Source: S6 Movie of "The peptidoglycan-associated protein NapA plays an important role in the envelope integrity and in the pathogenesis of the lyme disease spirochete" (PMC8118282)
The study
The authors examine NapA, a protein of the Lyme disease bacterium Borrelia burgdorferi, and its relation to the cell-wall polymer peptidoglycan (PG). They test how human immune cells respond to PG purified from the parental strain 5A11 or a napA mutant, with or without protease treatment to remove attached proteins ("+ T", trypsin).

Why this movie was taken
It is one of a set of microfluidic migration assays. Human HL-60 cells, differentiated to a neutrophil-like state (dHL-60) and stained with Hoechst (blue, nuclei), are loaded in the central vertical chamber. Ladder-like channels, 10 µm wide, link it to a reservoir on each side: "Media" (left) and "5A11/napA + T" (right), i.e. protease-treated PG from the napA mutant. The published caption instead says protease-treated 5A11 PG (125 µg/mL), so the strain is uncertain. Brightfield and fluorescence are merged; 10x objective, 37°C, images every 2 min for 5 h. The bar's length is not stated for the movie (500 µm in the matching figure).

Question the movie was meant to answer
Do the cells leave the central chamber, and if so how many, when and towards which side?

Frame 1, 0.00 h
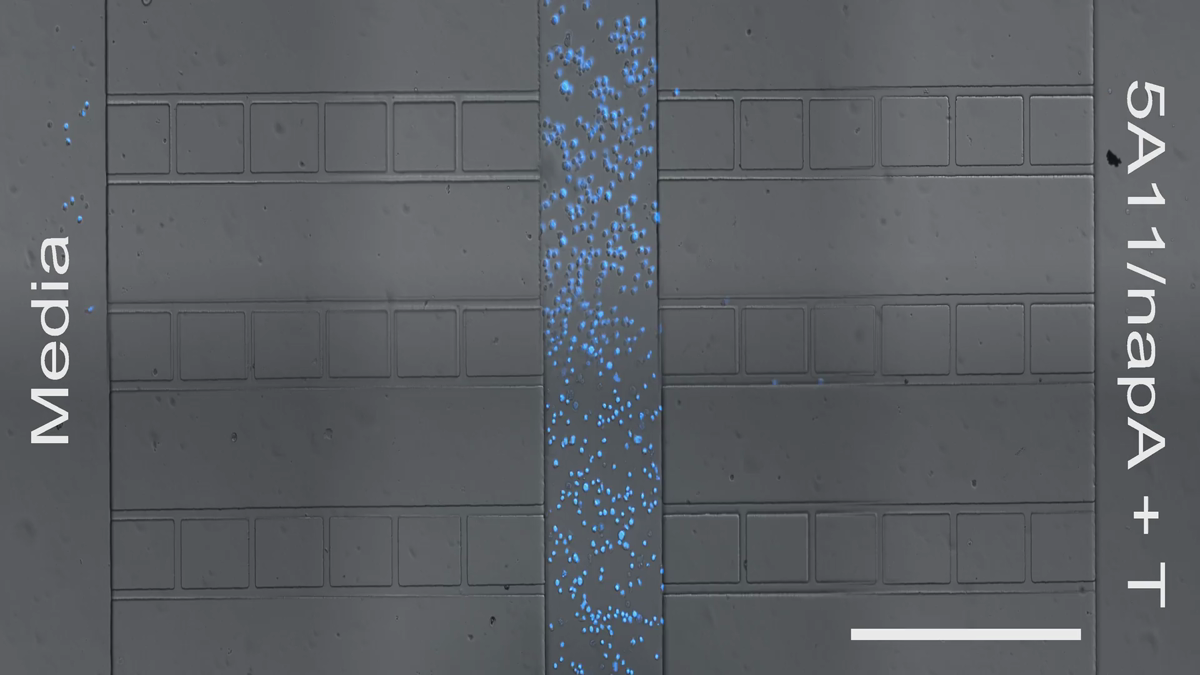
The cells here are human dHL-60s, neutrophil-like cells that crawl by pushing out an actin-rich front and contracting myosin at the rear. Neutrophils normally orient when surface receptors, mostly G-protein-coupled, sense more attractant on one side, such as formyl peptides, C5a or IL-8, and their deformable nuclei let them squeeze through gaps. Here the cells can reach plain medium or protease-treated *Borrelia* PG through 10 µm ladder channels, which should confine them to roughly single file. Because trypsin strips attached proteins, and a napA mutant would lack NapA anyway, the test is whether the polymer without its proteins still draws cells. The label and caption disagree on the strain. Any gradient must form by diffusion along the ladders, probably slowly for large PG fragments.

At the start, several hundred Hoechst-stained cells fill the central chamber from wall to wall, mostly rounded and separate, with no obvious crowding toward the PG side. Their differing sharpness along the chamber is probably focus, not cell state. A few cells already sit in the PG-side ladders, and about ten lie in the media reservoir. Since there is no earlier frame, these may be strays from loading; they form the baseline against which later departures should be counted.

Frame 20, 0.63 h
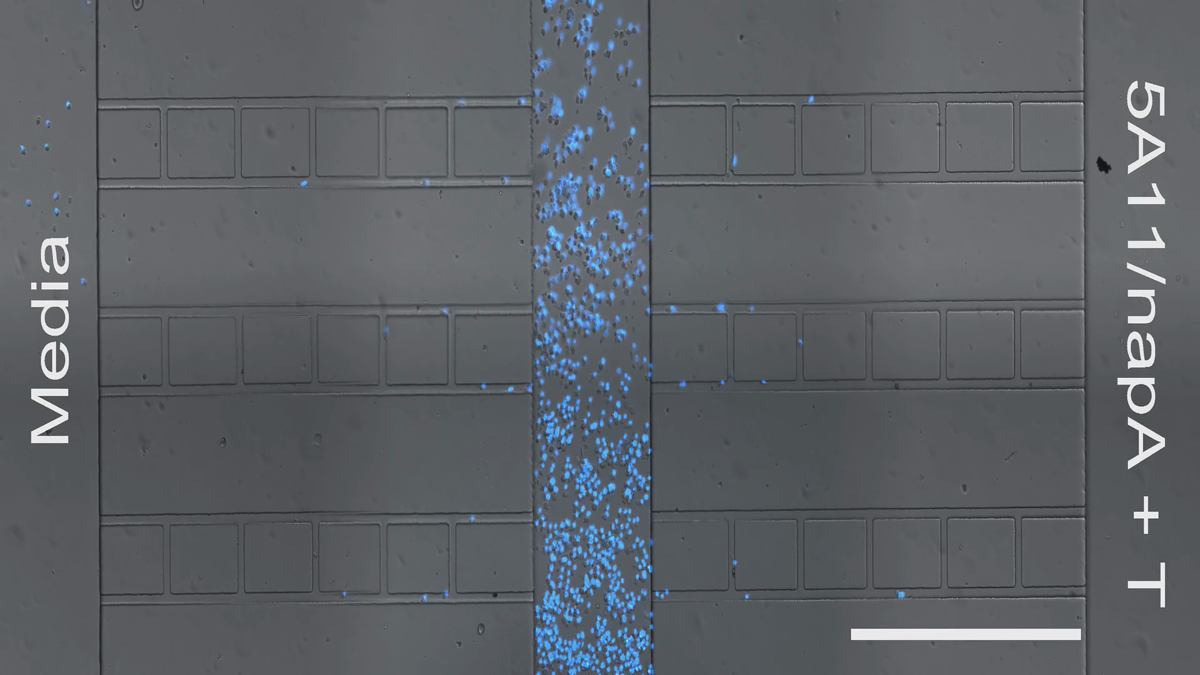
The dHL-60s have become motile and are entering the ladders on both sides, so far with no clear preference for PG. About fifteen now occupy each side's channels, where the media side began empty and the PG side held a few. Entries began within minutes, and the leading cells then advanced steadily to about halfway along each ladder; none has reached either reservoir. If the bar is 500 µm, leaders move at roughly 15–20 µm/min. In other work dHL-60s reach about 24 µm/min in channels leading to fMLP [PMC7804120], so this favours crawling over passive diffusion. Some sit in the cross-rungs, so they are not all taking the straight path outward.

Near-equal entry suggests basal motility or shared activation after loading, with confinement probably sustaining polarity; a usable PG gradient may not have formed yet. The central chamber holds about 330–390 cells for half an hour, then climbs past 500 within the last few minutes as cells crowd one end. That is too many too fast for crawling, so flow along the chamber probably brings cells in from outside the view, and local density cannot measure departures. The media-reservoir cells keep roughly the same grouping, supporting their being loading strays.

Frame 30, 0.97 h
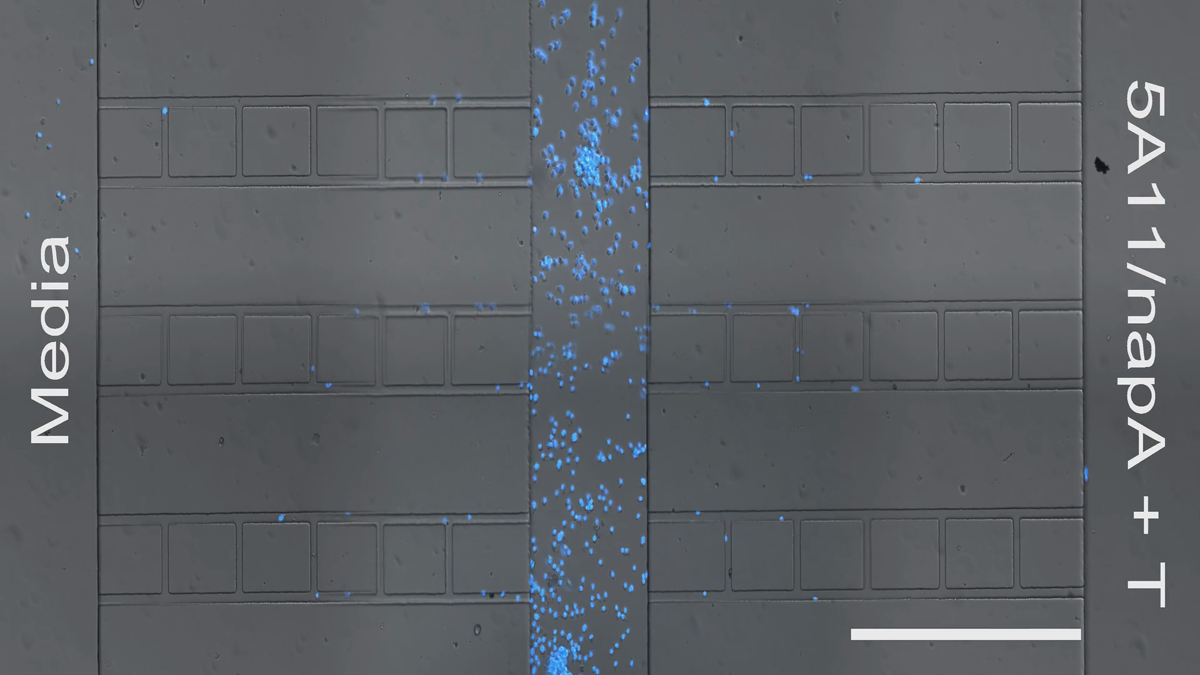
The dHL-60s continue to enter both ladders about equally, now just over twenty per side, so trypsin-treated PG is not visibly biasing recruitment. The lead PG-side cell crossed a rung, reached the reservoir by about 0.9 h and then moved along its wall, the first exit seen. The lead media-side cell came almost as far but turned into the last rung, and another advanced PG-side cell crossed a rung and headed back inward. Such turns strengthen the case for crawling over drift, and suggest exploratory migration rather than strong gradient guidance; one exit is too few to show attraction.

The influx into the central chamber was transient: about 550 cells were in view near 0.7 h, then about 250 by 0.8 h, settling near 320, somewhat below the number at the start. Ladder entries explain only a small part of that fall, so most of the missing cells were probably carried along the chamber out of view. Compact groups also formed and persisted among scattered cells, consistent with flow-driven gathering plus cell–cell adhesion. Neutrophil swarming, relayed elsewhere by leukotriene B4 [PMC9576560], is possible but untested here.

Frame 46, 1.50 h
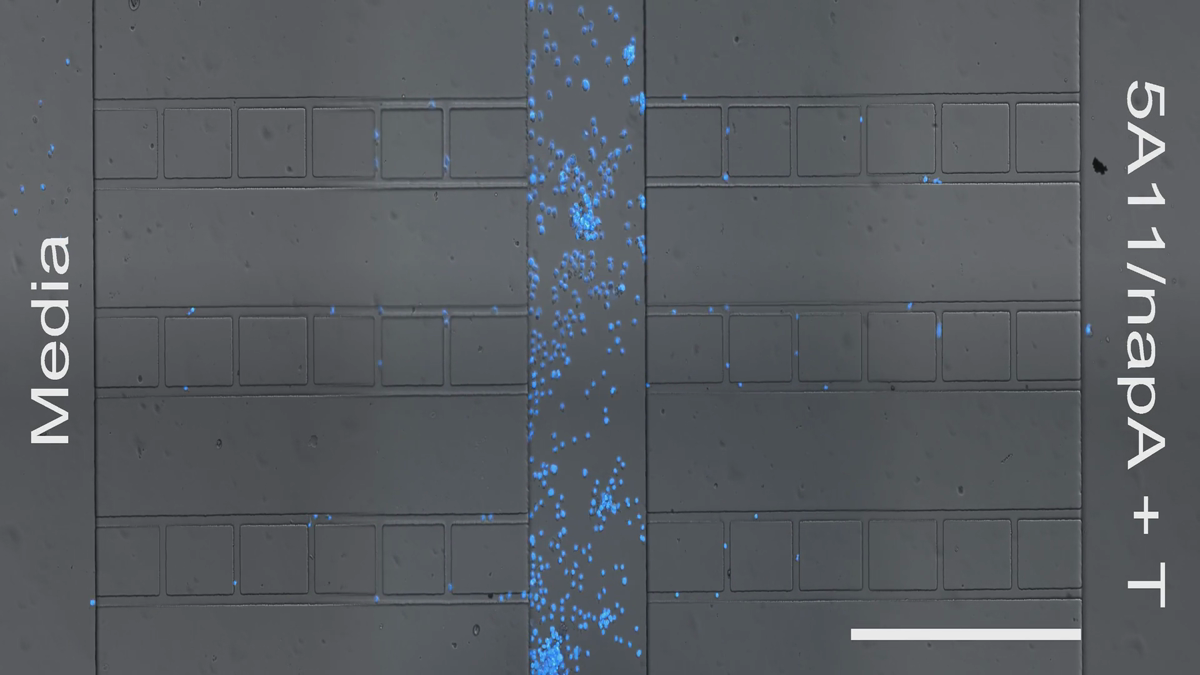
The dHL-60s keep exploring both sides about equally, with a little over twenty in each ladder set, so trypsin-treated PG still recruits no visible excess. Ladder totals have barely risen since 0.97 h, partly because cells turn back: a leading media-side cell reversed near the reservoir and crawled back several compartments at nearly 20 µm/min if the bar is 500 µm. By 1.50 h another reaches the media reservoir's edge, matching the single earlier PG-side exit. That earlier cell first ran along the reservoir wall at about 18 µm/min, then slowed to about 5 and wandered up to some 40 µm from the wall before coming back to it.

Speeds overlap between the sides. Toward PG, two leading pairs advance at about 8–9 µm/min, but a single cell ahead of them covers its channel at about 15; on the media side, followers also make about 7–10 µm/min and only the fastest approach 20. A PG-side cell in a rung barely moves for roughly 25 min, but one lodged or resting cell does not show PG-induced arrest.

In the central chamber, the largest cluster persists after drifting slightly along it. It looks no bigger, and neighbours do not visibly converge on it, which favours adhesion over active swarming.

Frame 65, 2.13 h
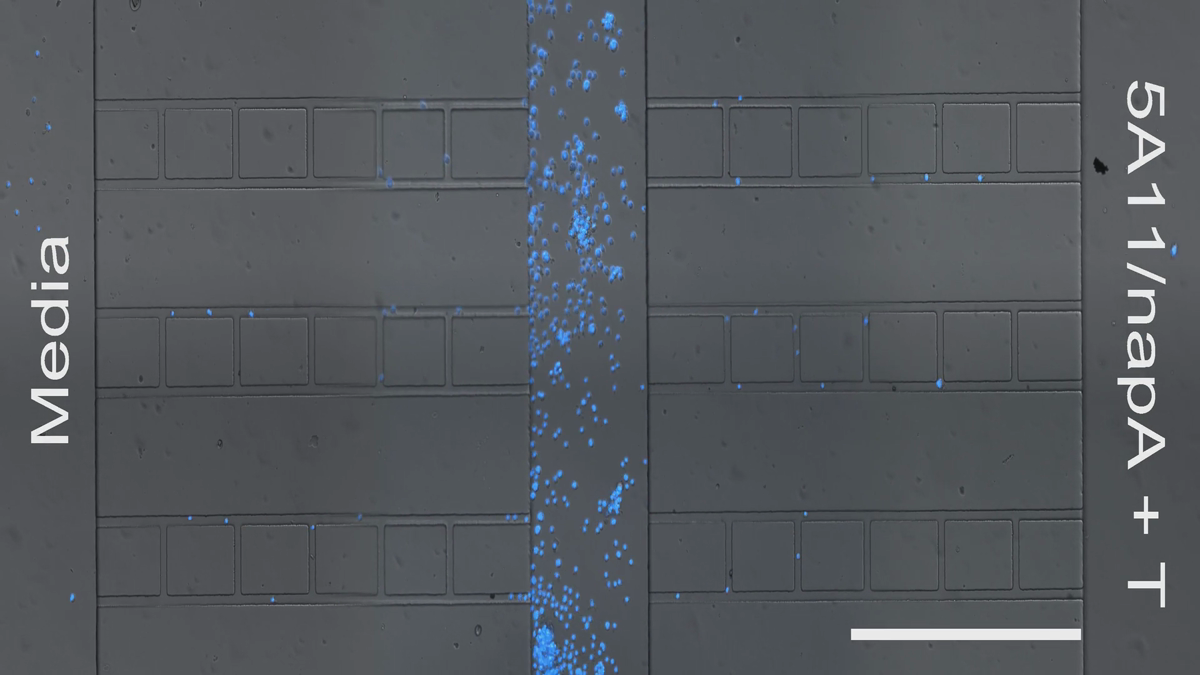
The dHL-60s have kept exploring without building up toward PG: about eighteen occupy the PG-side ladders and a little over twenty the media side, and exits stay at one per side. The media-side exit is now complete, its cell having crept about 50 µm into the reservoir and stopped beside the ladder mouth. Entries are probably balanced by reversals, since leaders on both sides have turned back.

Motility is fading on both sides, but the PG side falls quiet first. Around 1.5 h roughly half the ladder cells on each side still move faster than 3 µm/min if the bar is 500 µm. By 2.0 h essentially no PG-side cell does, whereas about a fifth to a third of media-side cells still shuttle back and forth. One PG-side leader crossed its rung, then stalled at the far junction for about half an hour, while another turned back. Waning polarity after loading could explain the general slowing, and the earlier PG-side stop keeps a PG effect possible, though it rests on few cells. The cell in the PG reservoir still crawled, in bouts of about 10 µm/min away from the wall, so that environment had not immobilised it.

In the central chamber, a small clump left the PG-side wall and moved as a unit, consistent with cell–cell adhesion. The largest cluster is still not visibly recruiting neighbours, so swarming remains unsupported.

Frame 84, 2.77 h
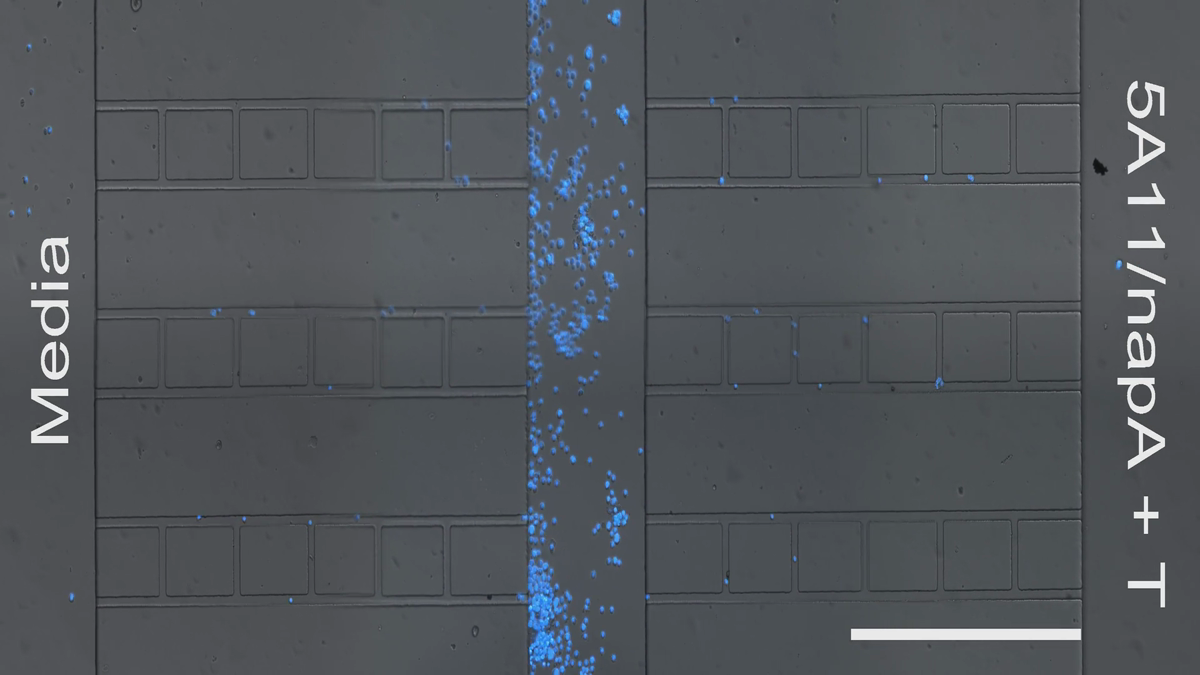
The dHL-60s are now retreating more than advancing, with no new exits on either side, so trypsin-treated PG is not drawing them further. About eighteen remain in the PG-side ladders, almost all of them nearly stationary, while the media side falls from a little over twenty to about eighteen as cells near its mouths return to the chamber. A media-side pair backed up at about 4–5 µm/min if the bar is 500 µm, and PG-side cells in the lowest ladder also moved inward. A few outer media-side cells still oscillate outward and back at about 10 µm/min before stopping, while neighbours in the same channels barely move. This favours individual crawling, though weak flow could contribute. The exited PG-side cell has also crawled back toward the ladders. Without a gradient to stabilise their fronts, the last active cells probably repolarise at random; the earlier quiet on the PG side could be chance or a PG effect.

In the central chamber, about three quarters of the cells now lie in the media-side half. A pack already resting against that wall at one end slid tens of micrometres along it between the last two images. That jump suggests bulk displacement of loosely held cells rather than swarming or attraction to medium.

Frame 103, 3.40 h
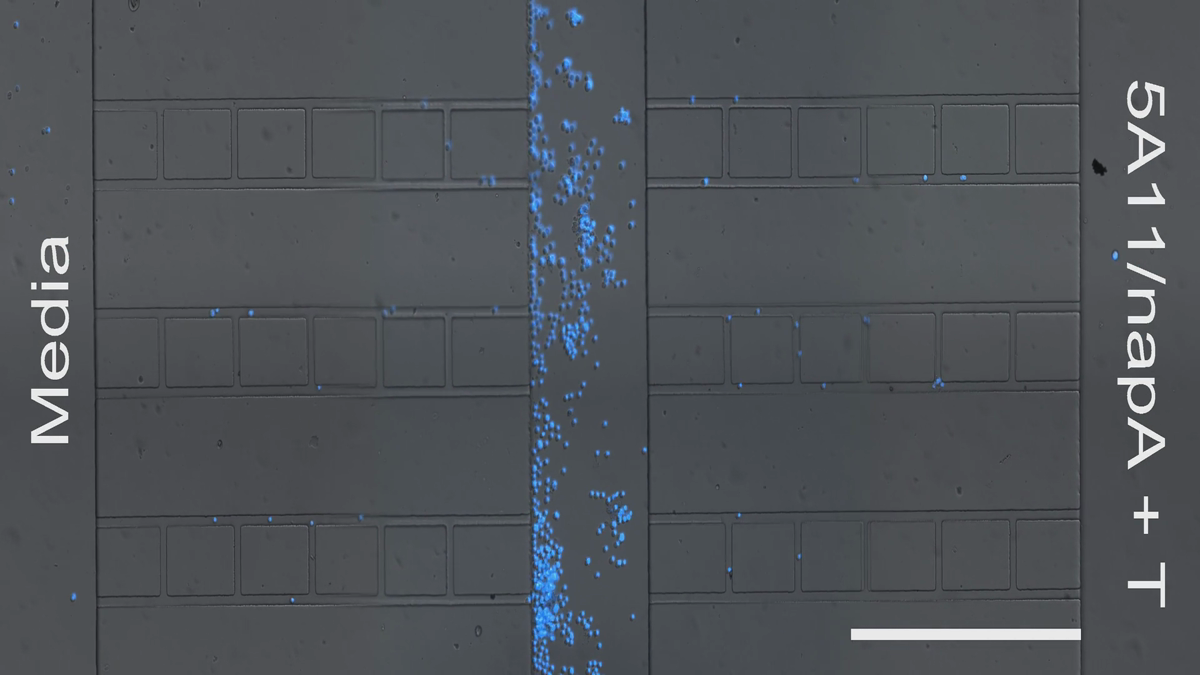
The dHL-60s have largely stopped exploring: many ladder cells stay put, the rest mostly creep back, and no new exit occurs. Trypsin-treated PG is still not pulling cells outward. About seventeen remain in the PG-side ladders and about fifteen on the media side, with losses at the chamber mouths.

One PG-side cell retreats steadily at about 2 µm/min if the bar is 500 µm, and several others, including a media-side pair, move inward more slowly; one media-side cell edges outward and then stops. Inward motion on both sides rules out a single cross-flow. Stationary neighbours in the same channels favour slow crawling, though weak inflow could contribute. Against inflow, several strays in the media reservoir creep the other way, away from the ladders, at about 1 µm/min. The exited PG-side cell has also nearly stopped. The PG side fell quiet first, but the media side has now followed, which suggests general loss of polarity or ageing in the device more than PG-specific arrest.

In the central chamber, the packed cells gradually loosen and spread along the media-side wall. This weakens my emphasis on adhesion: much of that packing was probably reversible crowding, and swarming remains unsupported.

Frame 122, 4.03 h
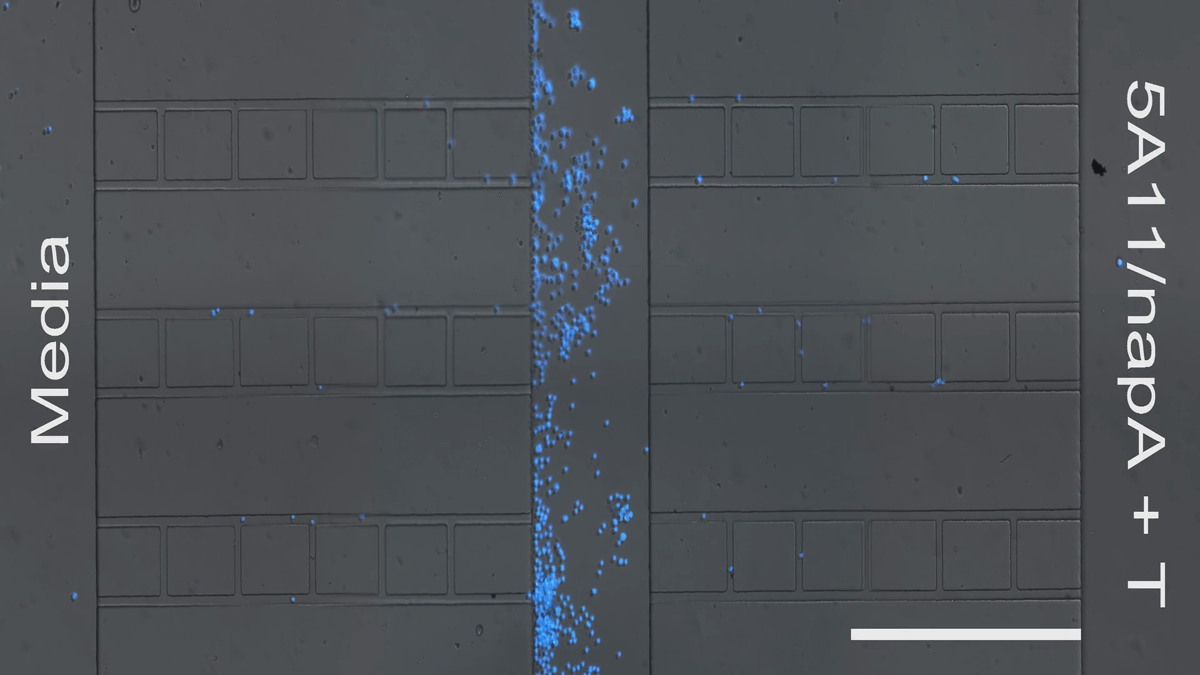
The dHL-60s have almost stopped migrating. No cell visibly exits into either reservoir and ladder numbers are essentially unchanged, so trypsin-treated PG still recruits nothing after four hours.

Most ladder cells hold their places, and about seven creep, all back toward the central chamber, including two followers in one media-side channel. The fastest, on the PG side, retreats steadily at about 2 µm/min if the bar is 500 µm, a tenth of the early speed. Such consistent inward motion weakens my idea of random repolarisation, which should send some cells outward. Weak inflow from both reservoirs could carry loosely attached cells past adherent or lodged neighbours. However, the media-reservoir strays keep creeping away from the ladders at about 0.7 µm/min and several have left the view, which simple inflow does not predict; a cue from the crowded chamber would not predict it either. The exited PG-side cell barely moves.

In the central chamber, the mid-chamber group loosens rather than gaining recruits, further weakening swarming. Cells remain packed by a media-side ladder mouth without clearly entering, suggesting that the drive to explore, rather than access, is now limiting.

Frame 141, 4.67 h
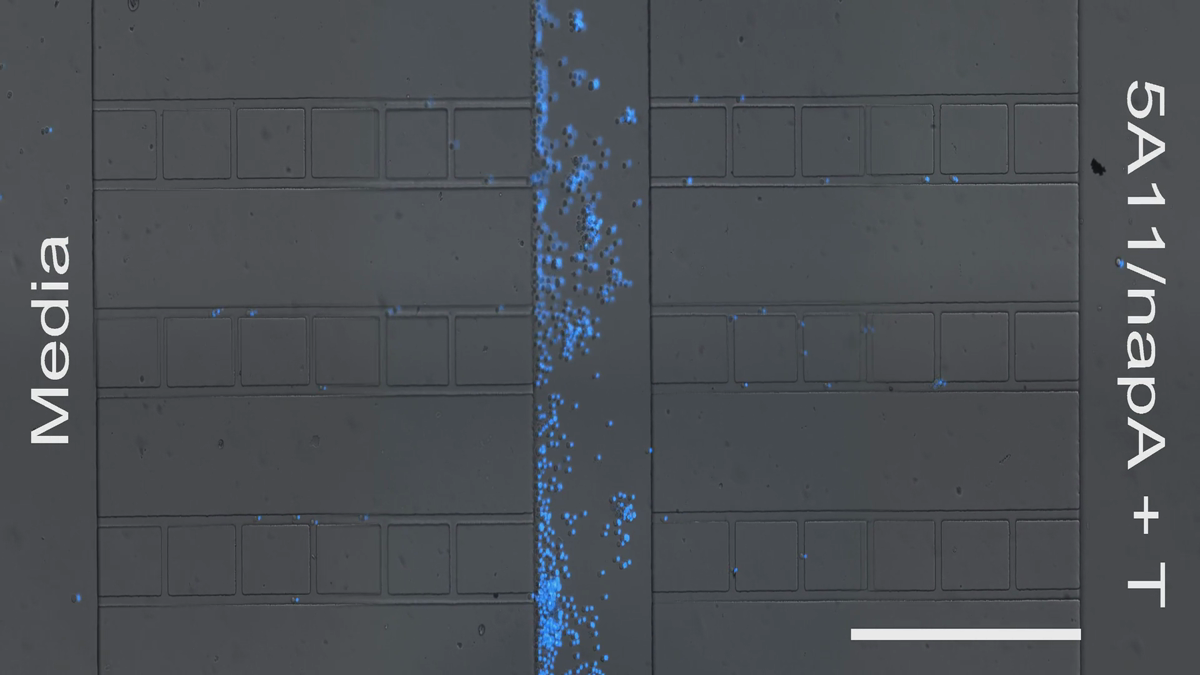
The dHL-60s are now almost entirely stationary, and trypsin-treated PG still draws no visible exits. About eighteen cells remain in the PG-side ladders and about fifteen on the media side, where the cell nearest one mouth has crept back to the chamber's edge.

The few movers all head inward. In the lowest PG-side ladder shown, the fastest retreats at about 2 µm/min if the bar is 500 µm and nearly reaches the chamber, while two in the uppermost PG-side ladder and an outer media-side cell go at 1 µm/min or less. This slow, one-way drift on both sides fits weak inflow past better-anchored neighbours more than active searching, though sluggish crawling remains possible. The exited PG-side cell no longer moves.

In the central chamber, the groups keep their arrangement and gain no recruits; late blurring of nuclei there is focus. Such widespread arrest probably reflects lost polarity or declining health, but Hoechst as used here cannot distinguish resting from dying cells.

